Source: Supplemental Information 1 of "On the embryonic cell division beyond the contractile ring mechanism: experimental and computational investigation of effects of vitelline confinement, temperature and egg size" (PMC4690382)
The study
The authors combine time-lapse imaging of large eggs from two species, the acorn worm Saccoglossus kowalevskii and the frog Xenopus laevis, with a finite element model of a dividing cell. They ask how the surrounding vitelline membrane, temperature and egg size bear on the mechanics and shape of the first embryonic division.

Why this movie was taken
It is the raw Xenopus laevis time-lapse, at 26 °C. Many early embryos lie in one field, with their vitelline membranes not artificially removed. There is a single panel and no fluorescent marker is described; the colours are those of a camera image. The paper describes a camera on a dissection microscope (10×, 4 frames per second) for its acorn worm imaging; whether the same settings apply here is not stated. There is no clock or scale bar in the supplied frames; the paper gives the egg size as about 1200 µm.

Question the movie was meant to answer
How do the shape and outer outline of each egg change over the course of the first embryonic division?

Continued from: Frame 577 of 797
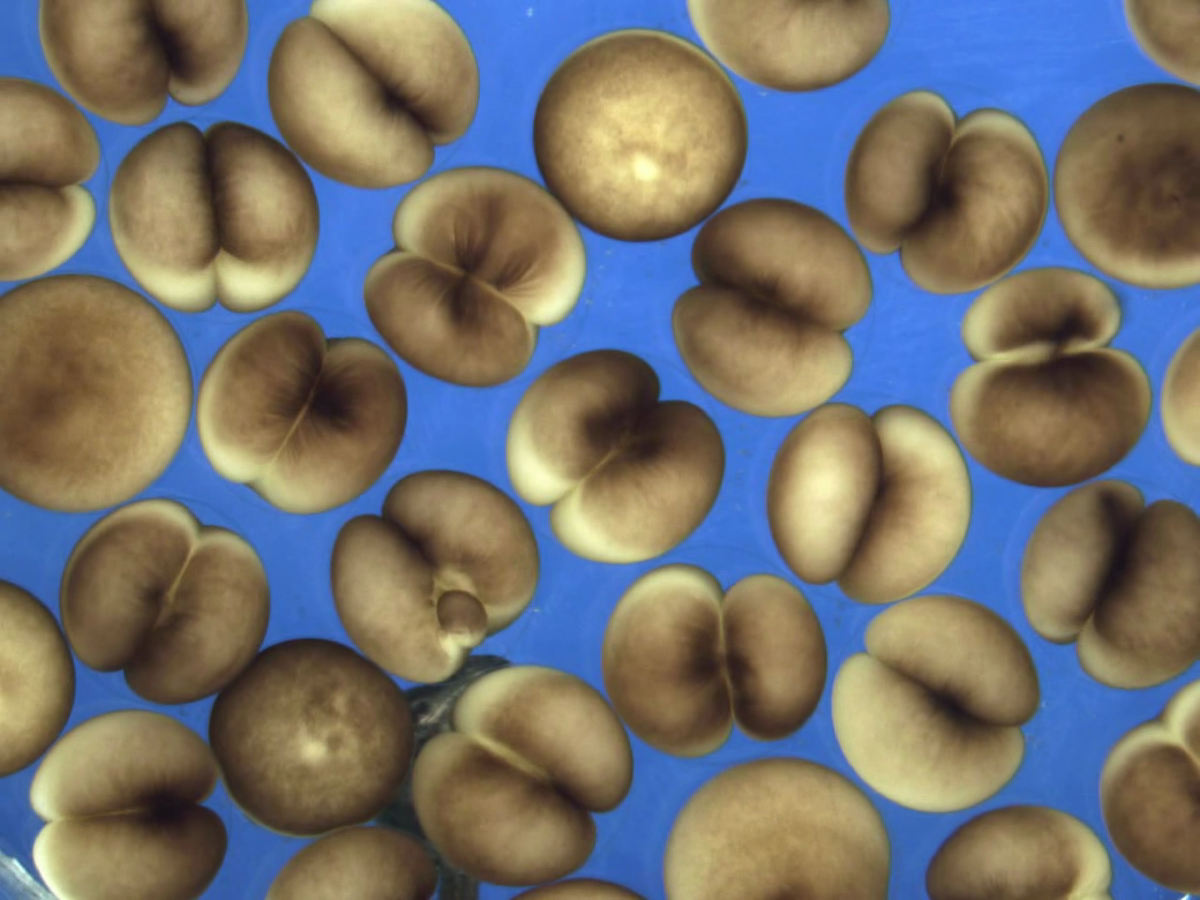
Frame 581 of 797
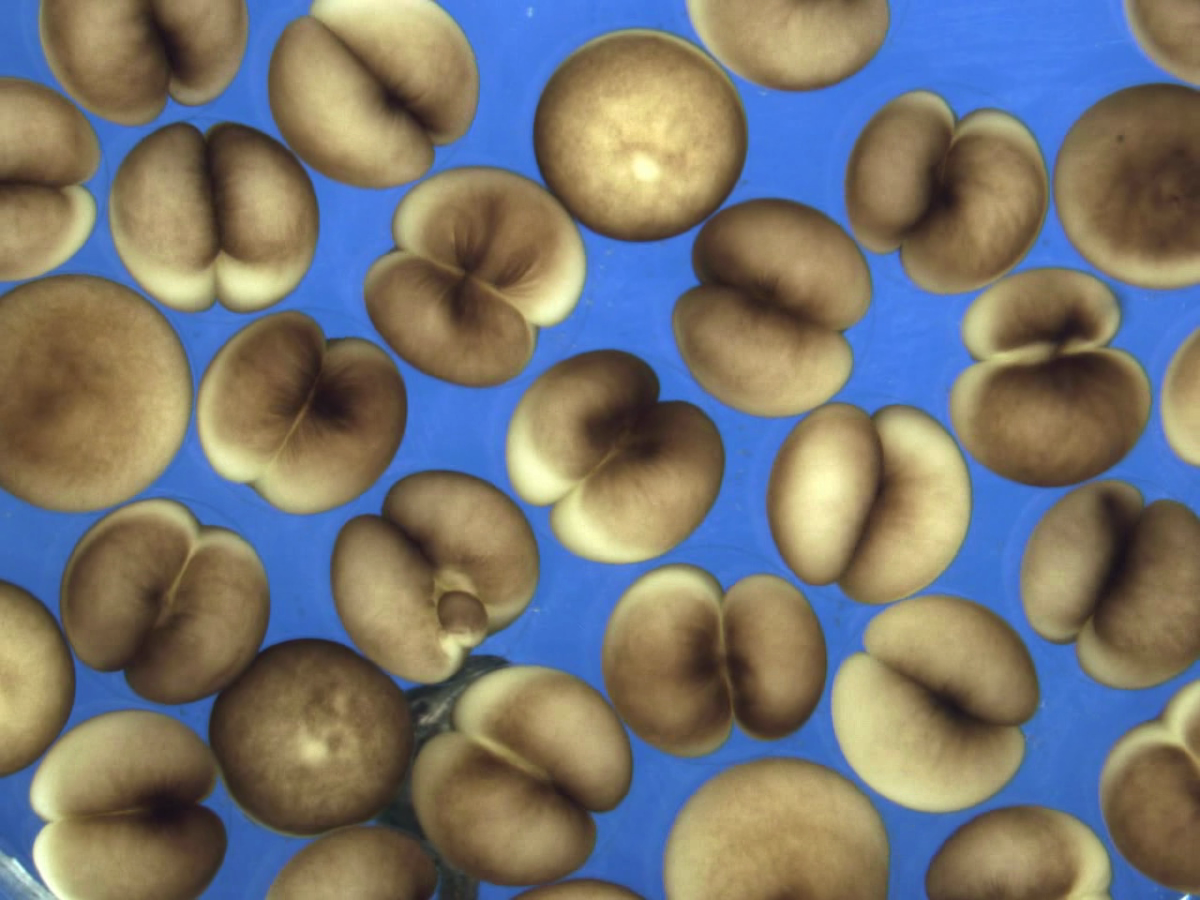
The embryos make no resolvable progress over these four frames: the last delayed embryo keeps its two notches and pale seam, and the forked embryo's pigmented island keeps its size and place. Any shrinkage of that island is therefore slow, and its smooth, rounded form fits a small separate lobe or fragment of cytoplasm as well as a patch being covered.

The held shapes show embryos at different stages side by side. Late cleavers still have creases fanning from thin pale furrows, so their cortex is probably still under tension. Several older embryos have smooth lobes meeting at a dark fold, as expected once tension eases and the blastomeres press together. No blastomere shows a second furrow, and no outline elongates further.

I should correct my repeated focus on the mottled eggs: a few other round eggs, including the large one at the edge of the field, also show no furrow, so they are either unfertilised, arrested, still delayed or cleaving out of view.

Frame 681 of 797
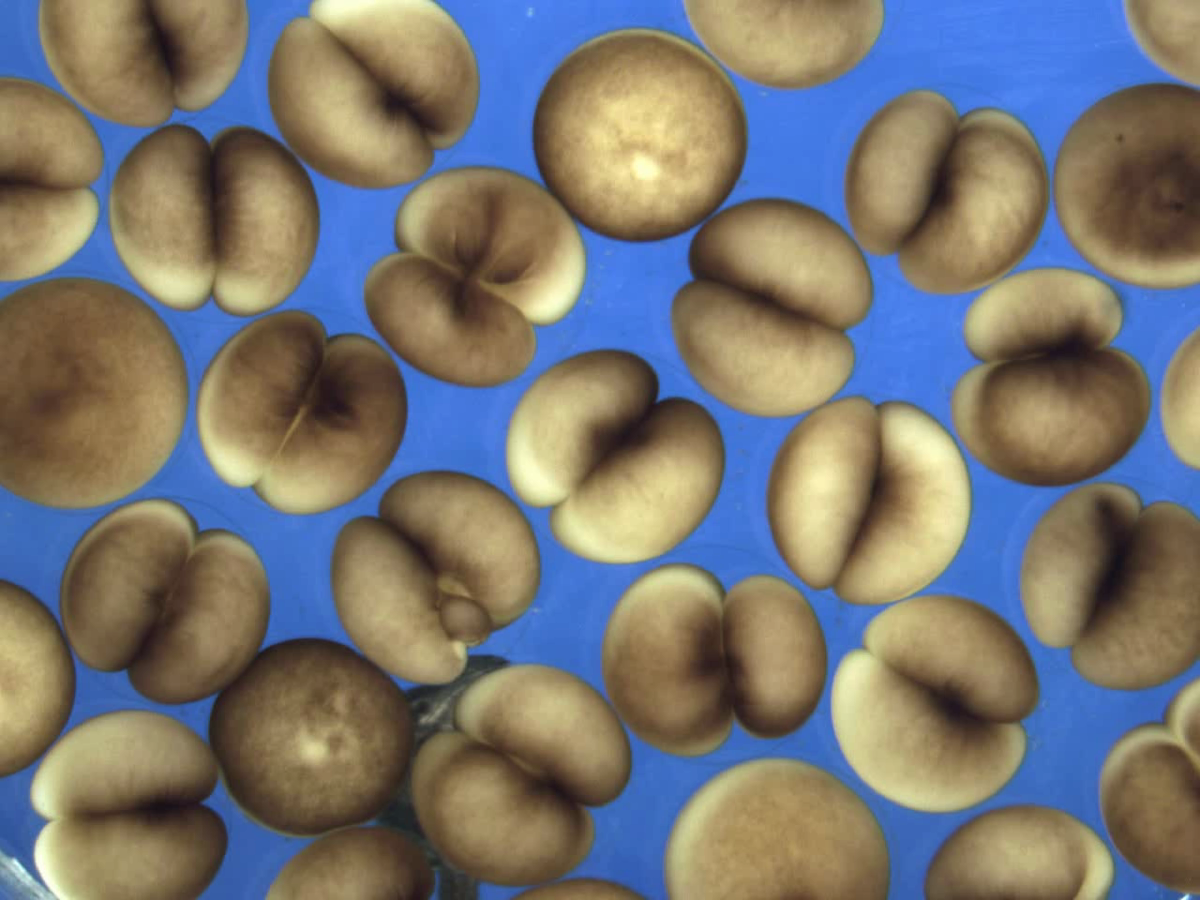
Most cleaved embryos are now closing their furrows, as the two blastomeres press together. In the embryo whose blastomeres are clearly unequal in view, the pale band between them gradually narrows to a thin seam and then becomes mostly a dark fold. The central embryo loses its pale line in the same way, somewhat sooner. Rising adhesion and relaxing furrow tension would explain this, with the unpigmented membrane probably hidden between the cells. Some early embryos also regain about 2% of their length along the furrow without changing width, so they become rounder and not more elongated.

The last delayed embryo still shows its pale line and radiating creases, so its furrow cortex is probably still under tension. In another, the seam curves into an S-shaped fold and its creases soften.

The large undivided egg at the field's edge shrinks about 3% in diameter, drawing away from a thin arc around it, and gathers a blurred dark patch. Its cortex is probably contracting and rounding it up; in other eggs and embryos, cortical contraction waves accompany cell-cycle transitions [PMC5636809]. It may therefore be alive and late.

The forked embryo's island persists with little change in size, which favours a small separate lobe. No second furrow appears, and the round eggs remain uncleaved.

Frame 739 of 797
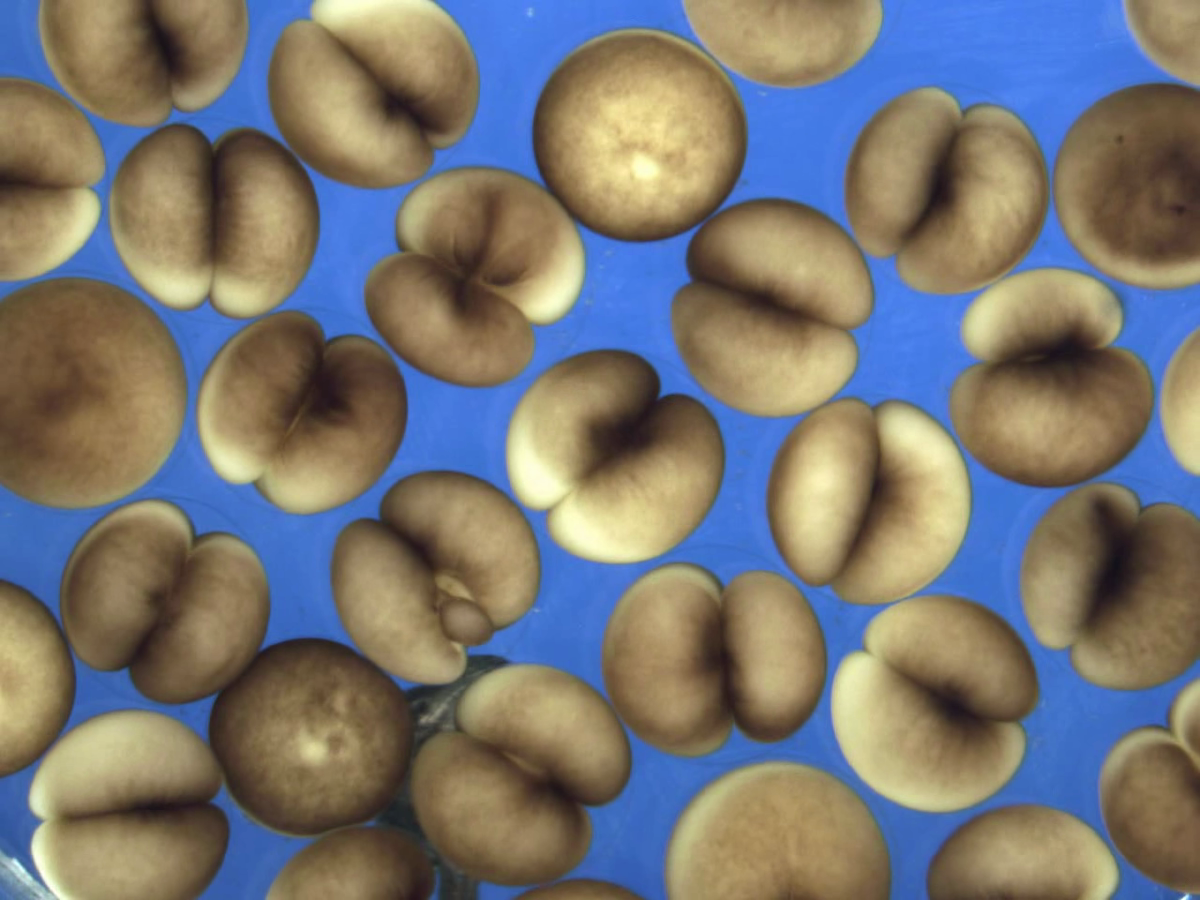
The closing phase has now reached the last delayed embryo, so late starters pass through the same sequence as the early ones. Its pale seam gradually shortens and fades into a dark fold, and the fan of creases softens. Furrow tension is probably easing while the two blastomeres press together and hide the unpigmented membrane. The thin pale seam also fades in the embryo with clearly unequal blastomeres.

In the partly visible embryo at the field's lower edge, a curved fold beside its pale margin slowly smooths out. Its margin had already notched at the limit of the field, so its cortex is more likely relaxing beside an existing furrow than losing one.

Several early embryos lengthen by about 2–3% parallel to the furrow while their width across it stays the same and the mottled eggs keep their size. The blastomeres may be flattening against each other, relaxing after furrowing or stretching before their next division. The late cleavers do not lengthen.

The round egg at the lower edge now carries a faint pale line, still undented, which may be a very late first furrow. No second furrow appears, the forked embryo's island keeps its size, and the other round eggs remain uncleaved.

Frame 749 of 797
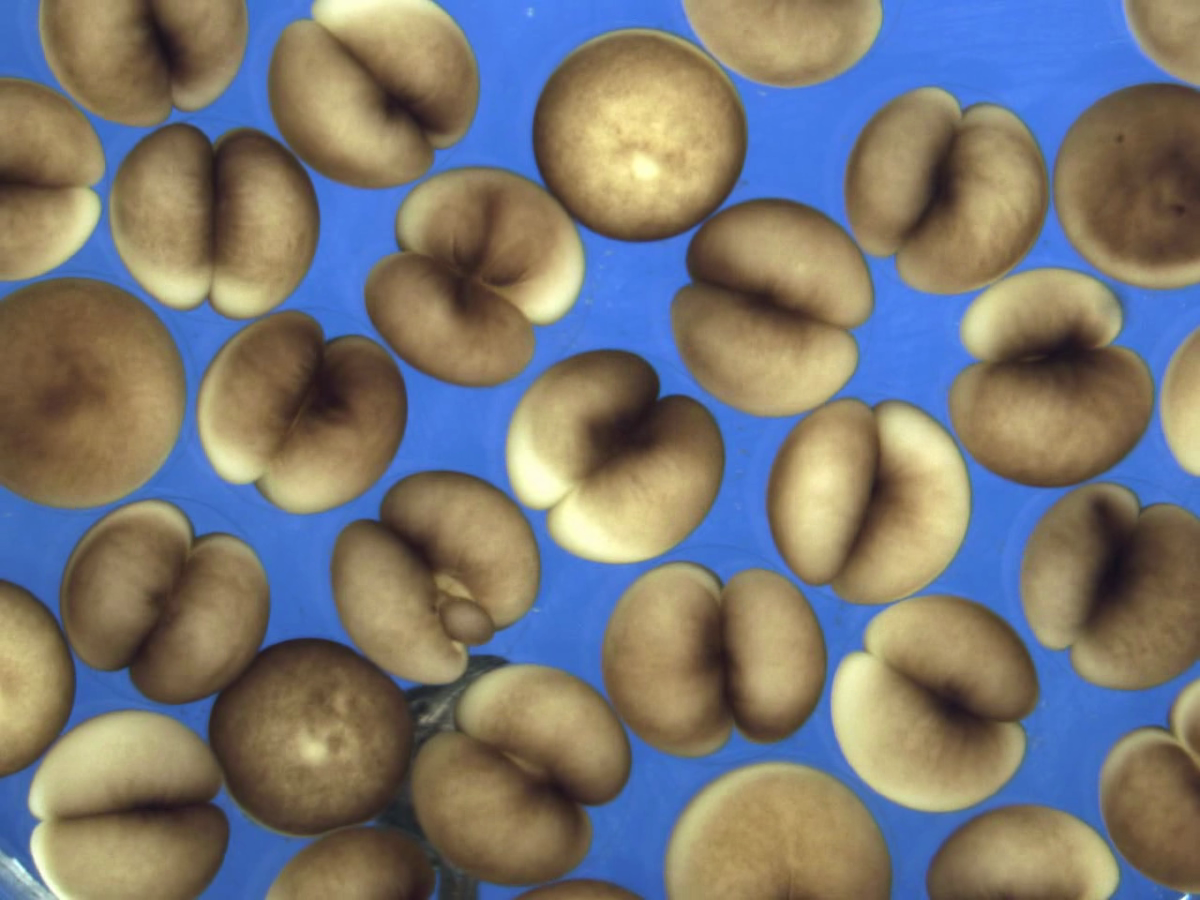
The two-cell embryos hold their shape over these ten frames, with no clear change in any fold, lobe or outline. Short pale seams and soft creases remain in a few embryos, including the one with the S-shaped fold, while most others meet at a dark fold. Closure of the blastomeres, and any relaxation of furrow tension behind it, is therefore slow or nearly complete. Lengthening parallel to the furrow is at most about half a percent here, too little to judge over so short a time.

The stable bilobed form probably reflects a balance between cortical tension, which rounds each blastomere, adhesion, which presses them together, and the envelope outside. Thin arcs cross the open notches of several embryos but lie close to the rounded flanks of the lobes. If these are envelopes, fluid fills the notch, while the flanks could still be held in. They could also be inner jelly surfaces. The faint line in the round egg at the lower edge persists. No second furrow is evident, the forked embryo's rounded island persists, and the mottled eggs remain uncleaved.

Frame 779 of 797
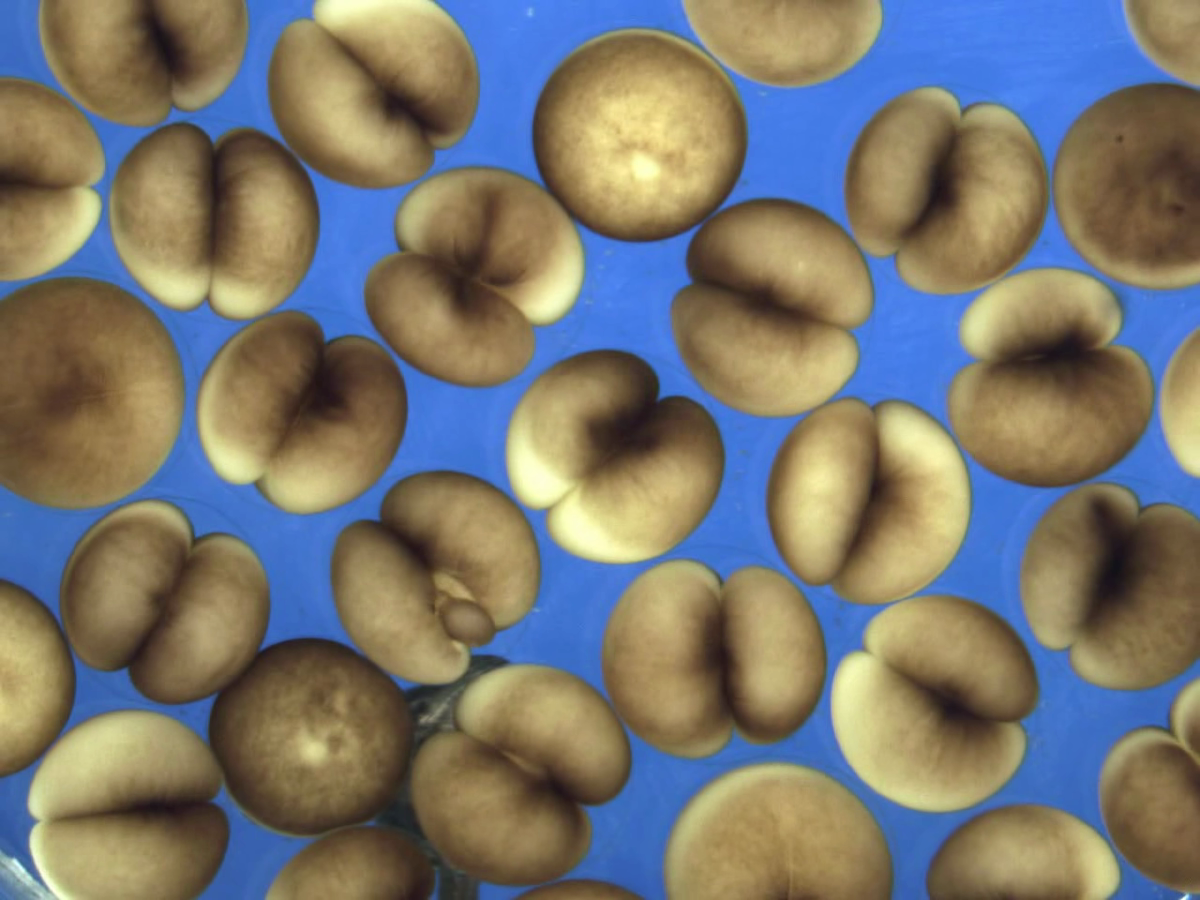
Second cleavage is probably beginning in the most advanced embryos. In the side-by-side pair, one blastomere gains a faint curved crease running away from the shared fold, and late in the interval the embryo between that pair and the pale mottled egg shows a similar fine line starting at its first fold. Neither dents the margin. Both run roughly across the first furrow, as expected because in Xenopus the second spindles are known to lie parallel to the first cleavage plane.

Most other two-cell embryos hold their closed, bilobed form. A few, including the swirled embryo and the side-by-side pair, lengthen another 1–2% along the shared fold without narrowing across it. That may be preparation for division or further flattening of the blastomeres, but others stop lengthening or shorten slightly.

The large round egg at the field's edge, which I had listed as uncleaved, draws a thin pale line through its blurred dark patch toward the nearest margin, which is still unbroken. A pigment crease is possible, but a very late first furrow is more likely. The line in the round egg at the lower edge also sharpens. The forked embryo's rounded lobe persists, and the mottled eggs remain uncleaved.

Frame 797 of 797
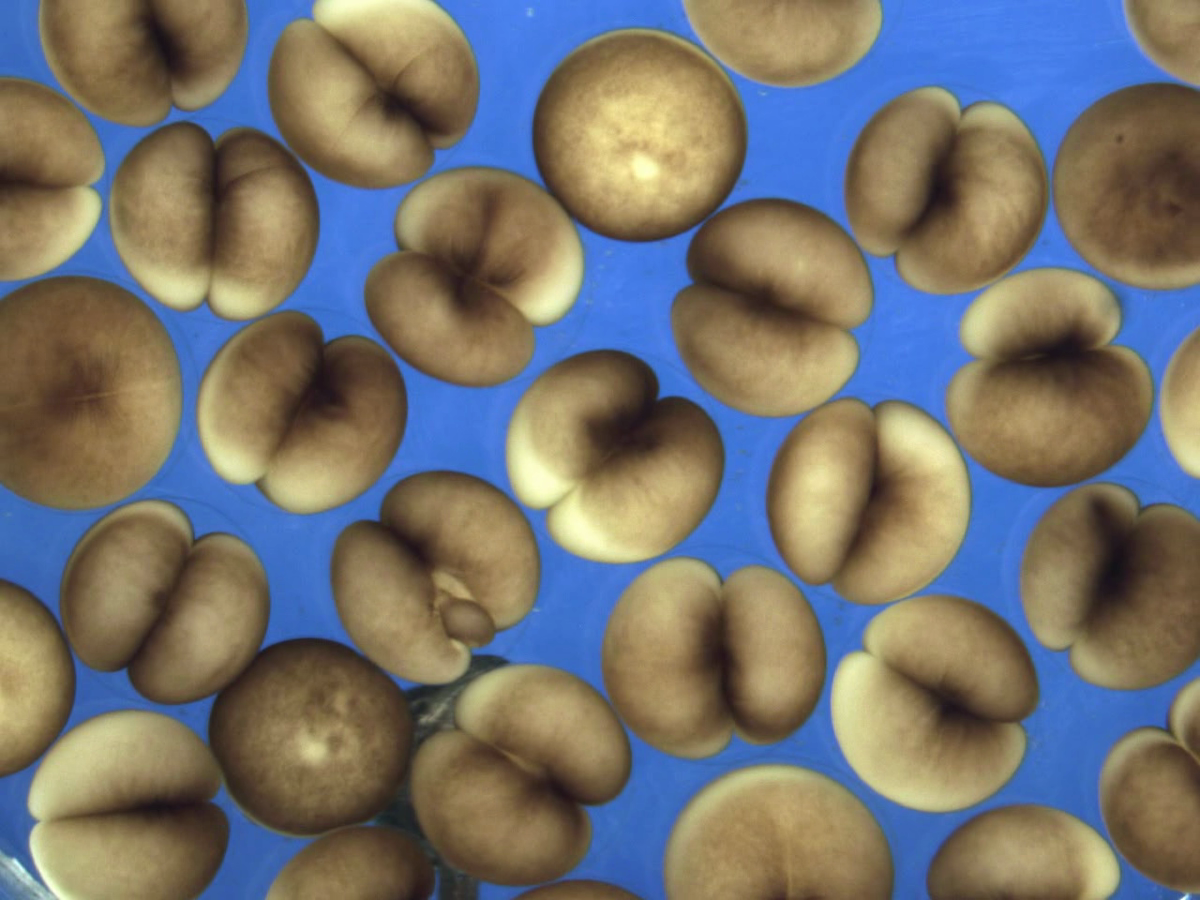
Second cleavage is now under way in two embryos while very late eggs are still making their first furrow. In the two-cell embryo beside the pale mottled egg's upper flank, the line in one blastomere lengthens outward from the dark first fold, and its sister then draws a shorter matching line, both roughly at right angles to the fold. In the side-by-side pair, one blastomere's curved crease sharpens across most of its surface, while the sister shows at most a short, faint one. None dents the margin yet. Sisters following each other this closely fits a shared cell-cycle clock, and the direction fits second spindles lying parallel to the first plane. The side-by-side pair had lengthened along its fold first, so that lengthening may be preparation for division; other embryos lengthened without a visible second furrow, so adhesion or relaxation remains possible.

The large round egg at the field's edge strengthens its line, creases fan out from it, and the margin flattens slightly where it points. That favours a first furrow over a pigment crease. The round egg at the lower edge also shows a clearer line, still undented. Mature bilobed outlines, the forked embryo's lobe and the mottled eggs barely change.

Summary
A Xenopus egg divides by recruiting cortical actomyosin along a furrow that starts near the animal pole and spreads around the yolk while new membrane is added; these molecules are known from other work, not labelled here. Eggs begin nearly round, with gathered pigment (frame 1). The earliest cleavers notch by frame 73. Surface lines then lengthen, creases fan from them, and a dent often follows where a line meets the margin (frames 113–189). More eggs join through frame 339, and delayed ones through frames 435–577. Pale furrow bands later close into dark folds as the blastomeres press together, in early eggs by frames 523–581 and late ones by 739. From about frame 770, fine lines across the first fold probably begin second cleavage in two embryos, while at least one edge egg is probably starting its first. The mottled eggs never cleave. Real times are uncertain: 4 frames per second would give only about 3.3 minutes. First and probable second furrows in one embryo are about 720 frames apart, and early cycles shorten to about 20 minutes by 28 °C [PMC3921120], so the movie probably spans roughly 20–30 minutes.

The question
The movie answers this well for outlines seen from above. They go from circular (frame 1) to notched, usually first on one side (frame 189), then bilobed (frames 435–581). In clear embryos the width across the furrow usually changes by 0–2% (at most about 5%), while the length along it falls by about 7–11%. The embryo becomes mildly elongated mainly by narrowing. Early cleavers then regain 3–5% of that length by frame 797; late ones do not. Thin arcs, probably the vitelline envelope, span the notches and lie close to the lobes' flanks. The paper's confined simulation likewise keeps its width, whereas its unconfined one widens by about 30%, and acorn worm eggs lying in roomy envelopes become dumbbells. This favours confinement, but yolk and cortical tension could contribute: there is no envelope-free Xenopus comparison, and many eggs are tilted.

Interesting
1. One furrow forks around pigmented cortex (frame 189), which becomes a rounded lobe (frames 581–797). Extra asters from polyspermy, or a local furrow error, could pinch off a fragment. The fork is certain; separation is not. Imaging DNA, microtubules and membrane would distinguish these.

2. First cleavage starts so unevenly that some eggs begin as others probably enter second cleavage (frame 797). Fertilisation delay or slower cell cycles could explain it. I am confident of the asynchrony, not its cause. The undivided edge egg shrinks about 3% in diameter between frames 581 and 681, before its line appears, as if its cortex contracts before furrowing. Timed insemination and tracking of surface contraction waves would test it.

3. Early embryos shorten along the fold, then lengthen from about frame 630 onward at constant width. Furrow tension may relax, adhesion may flatten the blastomeres, or they may be preparing to divide again. The change is measurable while the mottled eggs stay almost constant, but slight tilting could contribute. Side views, envelope removal, and blocking adhesion or second mitosis would separate these causes.

